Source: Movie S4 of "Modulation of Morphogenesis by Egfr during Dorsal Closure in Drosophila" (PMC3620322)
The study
The authors alter Egfr (EGF receptor) signalling in Drosophila embryos by mutation or tissue-specific transgenes, and examine tissue shape, gene expression and cell death in the epidermis and the amnioserosa, an extra-embryonic layer of large flat epithelial cells.

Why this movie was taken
It is part of the live imaging of Egfr mutants, to be compared with a control embryo carrying the same marker. One living embryo, heteroallelic for two Egfr loss-of-function alleles (EgfrH25/Egfrf2, printed in the frames), is filmed around the period of germband retraction. Ubi-DEcadherin-GFP (shown in grey) marks cell outlines. Single panel; time-lapse confocal, 20x objective, hanging-drop mount to avoid compression. 60 frames; the printed clock runs from 0 to about 2 h 33 min (about 2.6 min per frame if evenly spaced). The scale bar has no printed value; the related figure stills use 50 µm. Embryo orientation is not stated.

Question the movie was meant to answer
How do the germband and the amnioserosa look and behave over time in an embryo with reduced Egfr function?

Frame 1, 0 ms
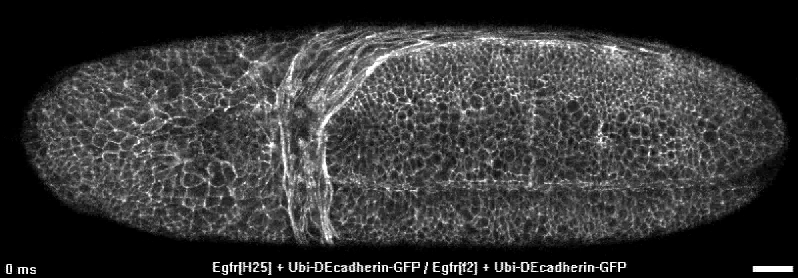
This embryo is probably still at the extended germband stage, seen from its dorsal side and rolled slightly. The germband, the segmented trunk primordium, is folded back over the dorsal surface, so its tail end lies just behind the head. Its small, packed epidermal cells carry a straight line of junctional DE-cadherin that I read as the ventral midline; the larger round outlines among them are probably cells rounding up for mitosis. Between head and germband, the amnioserosa is squeezed into a band that bends back along the germband's flank. Its cells are drawn out into long, thin strands, with DE-cadherin concentrated at both borders with the epidermis.

In normal embryos the germband then retracts, its tail moving around the posterior pole, while amnioserosa cells shorten, flatten and spread over the exposed dorsal surface. Work on other mutants shows that amnioserosa survival and its adhesion to the germband help drive this, alongside shape changes in the germband itself. Egfr signalling is known to support epidermal survival and fate, so the movie tests whether reduced receptor function disturbs retraction or either tissue's integrity. At this moment both tissues look continuous; one still cannot show whether retraction has begun, or reveal a defect without the control.

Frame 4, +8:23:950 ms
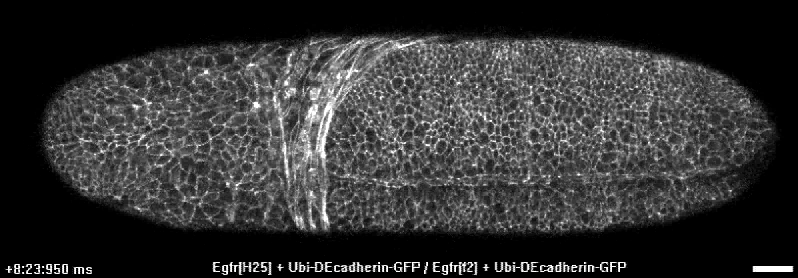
The germband has not measurably retracted in these 8 minutes: its tail end still abuts the amnioserosa just behind the head, and the presumed midline still runs straight up to it. The amnioserosa cells remain drawn out side by side across the band, with no sign yet of the shortening and flattening expected once the germband pulls away. The tissue therefore seems to be holding its extended configuration. DE-cadherin still marks an unbroken amnioserosa–germband border, so the two layers remain attached in view. The amnioserosa along the germband's flank drops out of sight, but the whole embryo outline also shrinks, so a shift in focus or slight roll explains this better than tissue loss.

Within the germband, the large round outlines occur among different cells from one time to the next. This supports the earlier reading of mitotic rounding, probably unsynchronised late epidermal divisions, although individual cells cannot be followed through division here. Nothing yet distinguishes an Egfr defect from a normal pause before retraction.

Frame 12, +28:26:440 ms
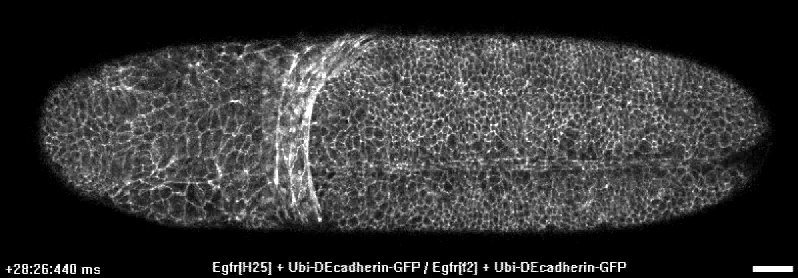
The germband still has not retracted. Its tail end remains just behind the head and, if anything, sits slightly closer to it, so the embryo is probably late in extension or pausing before retraction. The presumed midline has shifted toward the centre of the view while the amnioserosa along the opposite flank has slipped further out of sight, which together suggest a slow roll.

The amnioserosa has become a narrower, more even band. Its splayed part near the head has closed up, and the head-side border now runs nearly parallel to the germband edge; roll and slight germband advance could both contribute. Inside the band, a few shorter, irregular outlines appear among the long strands, possibly early shape change, but DE-cadherin still lines both borders without a break.

Germband cells now look smaller and more uniform, with fewer large round outlines, as expected if a round of divisions is ending. None of this yet identifies an Egfr defect.

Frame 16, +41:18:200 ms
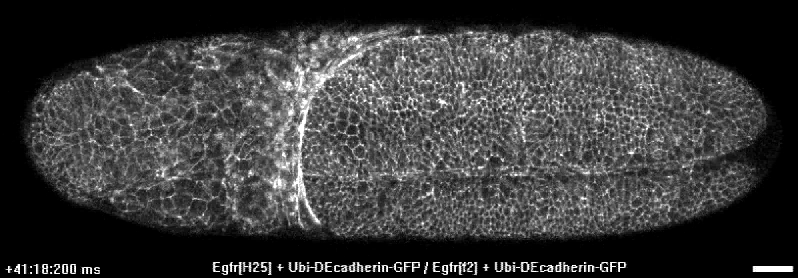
The amnioserosa is losing its ordered structure on its head side while the germband stays extended. About 13 minutes ago DE-cadherin lined both borders; now the head-side border has broken up, first along the flank and then across the band. Only a narrow set of taut strands remains along the germband edge, which stays sharp, so attachment there appears to hold.

Between these strands and the head lie scattered round, bright bodies, some projecting at the embryo's margin, and neighbouring head cells have less regular outlines. They are probably cells rounding up or dying, or debris being cleared. In another study of Egfr mutants the amnioserosa was likewise the first tissue to lose continuity (PMC10108703). The first flank damage appears across a longer gap with a refocus, so its exact start is unsure, but the rest of the border goes in the following frames at steady focus.

The germband's tail lies a few micrometres closer to the head (taking the embryo as about 0.5 mm long), so retraction has not begun. Near it, a cluster of enlarged germband cells becomes distinct, possibly a late mitotic group, and shallow notches at the flank suggest segmental furrows are forming.

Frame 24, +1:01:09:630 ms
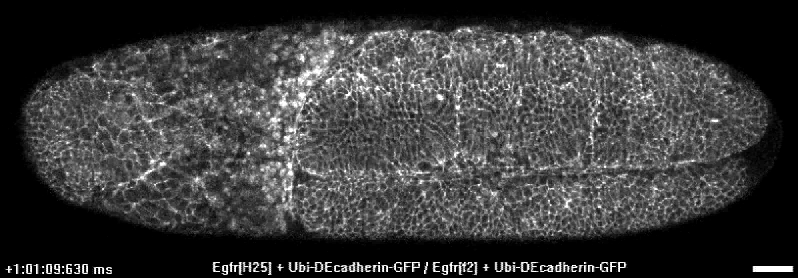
The amnioserosa is losing its remaining visible structure. The strands along the germband's tail thin first, then break up from the flank side, leaving only faint traces, so the attachment I thought was holding no longer looks secure. A dense band of round bodies has filled in beside them and spread toward the head, where many junctional outlines have also faded. This builds up over many frames at steady focus, which favours cell rounding and death over a focal effect. Some bodies could be macrophages, which in other embryos gather to engulf dying cells; DE-cadherin alone cannot separate these, or show whether they come from amnioserosa or head epidermis.

The germband, by contrast, keeps developing in place. Transverse DE-cadherin-rich lines and a scalloped flank mark segmental furrows, while the enlarged cells near the tail give way to small, packed ones, supporting the mitotic reading. The tail edge creeps roughly 5 µm further toward the head, and trunk cells shift the same way by a few micrometres. The germband is therefore still extending slightly or settling, and its lack of retraction cannot yet be blamed on the failing amnioserosa.

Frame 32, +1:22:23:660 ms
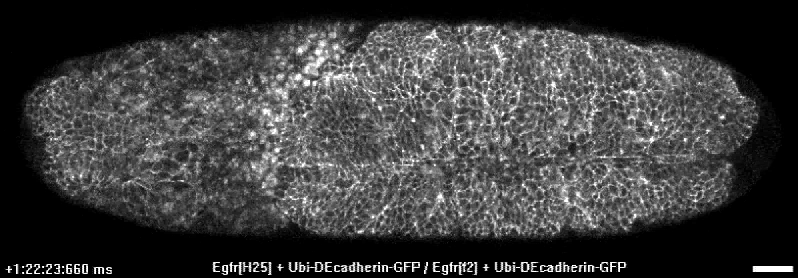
The germband's tail loses what is left of its DE-cadherin border with the amnioserosa. At first a thin, partial line remains near the midline; it breaks into short segments within about ten minutes and is essentially gone by the end, leaving germband cells directly beside the round bodies. A small refocus accompanies the first break, but the line does not return afterwards. The amnioserosa there is probably dead or detached, which would remove a tissue known from other work to be needed for retraction (PMC9574642). The bodies persist but spread no further as a dense band, so death may be passing its peak. I should add that some could be yolk globules exposed where the amnioserosa was lost.

The tail edge still advances, ending about 10 µm nearer the head, so it is neither held in place nor retracting.

The germband briefly gains further transverse furrows, which then become harder to trace as larger, rounder cell outlines spread across several segments; the midline also becomes patchy. This could be another round of divisions, or epidermis losing its order under weak Egfr signalling. Head outlines also fade further, so disruption is probably no longer confined to the amnioserosa, as in other Egfr mutants, whose head epidermis collapses after the amnioserosa (PMC10108703).

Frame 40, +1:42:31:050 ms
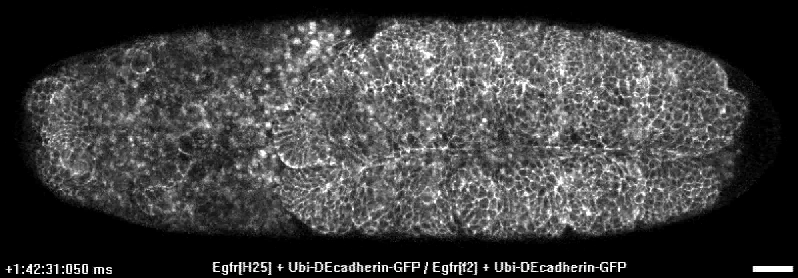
The germband stays extended while its tail end reshapes locally. Beside the front of the midline, tail cells lengthen into a fan over about ten minutes, and a smooth, curved DE-cadherin-rich edge then sharpens around them, forming a lobe that bends the midline aside. The epithelium is probably folding or curling under here, either as its released edge rounds up after losing the amnioserosa or as part of hindgut-opening morphogenesis; a tilted view along columnar cells would also look fan-shaped. The tail's headward creep has stopped, but it gains no distance from the head, so this is not retraction.

Bright DE-cadherin clusters now recur along the lateral trunk, one per segment, and are probably tracheal pits. In normal embryos these invaginate at stage 11, before retraction, so an extended germband may still suit the embryo's age. At the posterior bend the epidermis has drawn back about 20 µm from the stationary envelope around the embryo.

Round bodies thin out beside the tail but persist at the flank, which fits clearance or sinking of debris. Much of the head epidermis now lacks a readable junctional network, although its anterior tip keeps one.

Larger, rounded outlines spread through more of the trunk and furrows fade, but junctions remain connected. The midline is again traceable over much of its length, so its earlier patchiness was probably focal.

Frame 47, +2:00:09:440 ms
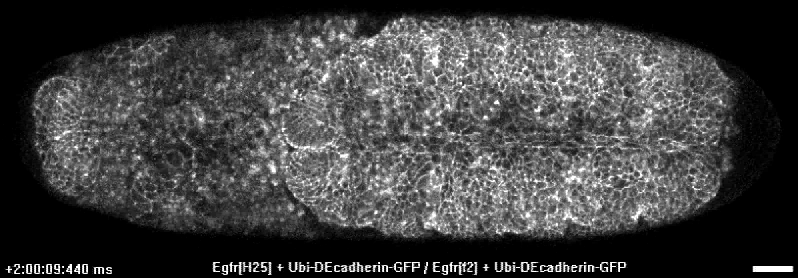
The germband remains nearly fully extended at two hours, its tail still about the same distance behind the head tip. This need not be a failure: the probable tracheal pits place the embryo around stage 11, and retraction follows that stage. The control embryo already has such clusters when its film starts, so it is filmed from a later stage. Trunk cells have also begun to creep away from the head, by only about 3–7 µm since the last look, although the posterior bend itself is drawing inward. That opposite motion could be the first flow of the germband around the bend.

The tail continues to remodel in place. The fan-shaped group compacts into a rounded lobe with narrower cell outlines and a curved, DE-cadherin-rich edge, and a matching lobe becomes clear across the midline. That near-symmetry favours organised terminal or hindgut-opening morphogenesis over random curling of a released edge. The midline slides toward the centre of the view, so a slow roll probably helps reveal the second lobe, and also the pair of parallel junctional lines now bordering the midline strip.

Round bodies at the flank become fewer and dimmer, consistent with clearance, sinking or rolling out of view. No amnioserosa sheet reappears. Trunk junctions stay connected, while most head epidermis behind the tip still lacks a readable network, so loss of visible organisation remains regional.

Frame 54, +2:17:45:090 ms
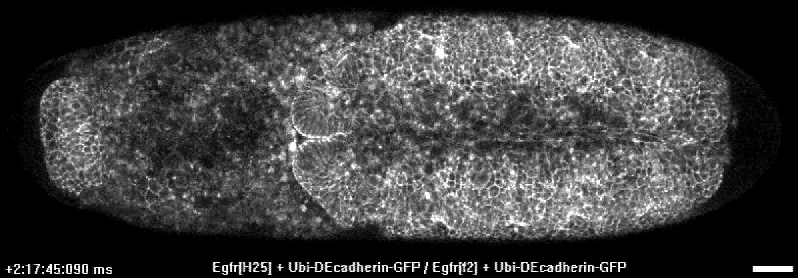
The germband is shaping its tail and edging away from the front of the egg. Trunk cells and tail lobes together move about 7 µm toward the posterior bend, which does not move with them, so this is tissue flow rather than drift of the whole embryo. The head tip draws back from the stationary envelope by a similar amount, which is why the tail gains no distance from it. The flow could be the start of retraction, or a general shortening of the body within the egg.

The two tail lobes become a clear mirror-image pair, pressed together along the midline, with DE-cadherin concentrated on both facing edges and narrow cells fanning toward them. These are probably the apical sides of columnar cells around a cleft, which strengthens the reading of organised terminal or hindgut-opening morphogenesis. A few round bodies persist at its mouth, possibly trapped debris or macrophages. Beside one lobe, a small cell group gathers around a bright slit late on, perhaps another invagination.

In the lateral trunk, the junctional network stays continuous and cell size holds steady, arguing against progressive disorder there. Along the midline, however, the strip with poorly resolved junctions broadens, with dark patches flanking it. Ventral epidermis may be sinking or dying, as known in Egfr mutants (PMC10108703), but a deeper focal plane could look similar. The head behind its tip loses most remaining outlines, and no amnioserosa sheet returns.

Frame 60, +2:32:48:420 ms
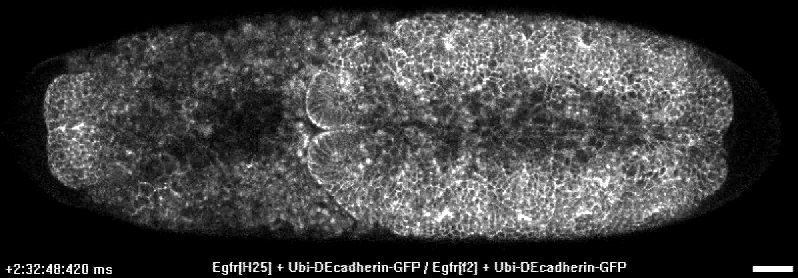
The germband is probably beginning to retract, slowly. Trunk cells speed up toward the posterior bend, and the tail moves about 7–8 µm the same way in 15 minutes (taking the embryo as about 0.5 mm long). The head tip draws back by less, so the tail now gains some 5 µm on it, while the posterior bend stays put or pulls slightly inward. The trunk cells move along with the tail, so compaction of the lobes alone does not explain this, although general shortening of the embryo within its envelope could contribute. The lobes stay organised while the cleft mouth between them opens.

Just lateral to one lobe, a rounded, DE-cadherin-edged bulge becomes clearer, probably a neighbouring segment. The segmental DE-cadherin clusters, probably tracheal pits, persist along the lateral trunk. They fit an embryo just reaching the normal time for retraction, so a delay cannot be read from this film alone.

The midline strip widens further and shows rounded outlines, perhaps neural cells beneath the epidermis. Ventral epidermal loss would expose them, and so would a deeper focal plane, which cuts lowest below the surface along the midline of a convex embryo. No amnioserosa sheet reappears, so any movement here proceeds without a visible one.

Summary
In the control embryo, amnioserosa cells shorten and spread as the germband retracts, and the two tissues stay attached. Here the germband starts extended, its tail just behind the head, with a band of elongated amnioserosa cells between them. Until about 28 min DE-cadherin lines both amnioserosa borders, while fewer large round germband cells suggest that a round of divisions is ending. By 41 min the head-side border has broken up. Round bodies, probably dying cells, macrophages or exposed yolk, are densest at about 50 min to 1 h, and the germband-side border is essentially gone by 1 h 22 min. No amnioserosa sheet reappears.

The germband keeps developing. Its tail creeps about 30 µm closer to the head until about 1 h 22 min (taking the embryo as about 0.5 mm long). Segmental furrows appear at about 1 h, probable tracheal pits by about 1 h 40 min, and paired tail lobes between about 1 h 40 min and 2 h 18 min. The trunk junctional network largely persists, but resolved junctions disappear from much of the head and later from a widening midline strip. From about 1 h 40 min trunk cells flow slowly toward the posterior bend, faster by the end, and the tail moves back about 15 µm, probably early retraction. The head tip and posterior bend meanwhile draw inward from the envelope.

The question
The movie answers partly. With reduced Egfr function, the amnioserosa begins as a continuous band (0 and 28 min), then loses its visible junctional organisation from its head side toward the germband (41 min to 1 h 22 min). The companion Egfrf2 embryo loses it in the same way, and the control does not, so roll or focus alone is an unlikely cause. Another study also found that the amnioserosa fails first in Egfr mutants, followed by the head epidermis, while the thoracic ectoderm at first stays epithelial (PMC10108703). The germband remains largely coherent and shapes its segments and tail, yet is still almost fully extended at 2 h 33 min. That is not proof of delay: the control already has tracheal-pit-like clusters when its film starts, so this film starts earlier. DE-cadherin does not report death, and whether amnioserosa loss slows retraction needs stage-matched controls and more embryos.

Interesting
First, tail cells build mirror-image lobes around a midline cleft without an adjoining visible amnioserosa. Terminal or hindgut-opening morphogenesis may therefore be independent of that tissue. I am confident of the shape, moderately of its identity; caudal or brachyenteron markers and amnioserosa ablation would test this.

Second, head epidermis behind the tip loses its readable network while the tip keeps one, so Egfr dependence may vary by region. In Egfr mutants, detachment of tissue from the vitelline membrane is reported to trigger collapse (PMC10108703); yet here the tip pulls away from the envelope and stays organised. Confidence is moderate, since depth could contribute. Deep z-stacks with a caspase reporter and a dye in the perivitelline space would test it.

Third, the ventral midline strip widens and reveals rounded outlines by 2 h 33 min, perhaps neural cells exposed by loss of ventral epidermis. Confidence is low, because a deeper focal plane would look similar. Optical cross-sections with a neural marker would separate these. Removing the proapoptotic genes prevents tissue disintegration in Egfr mutants (PMC10108703), so the same background would show whether death opens this strip.

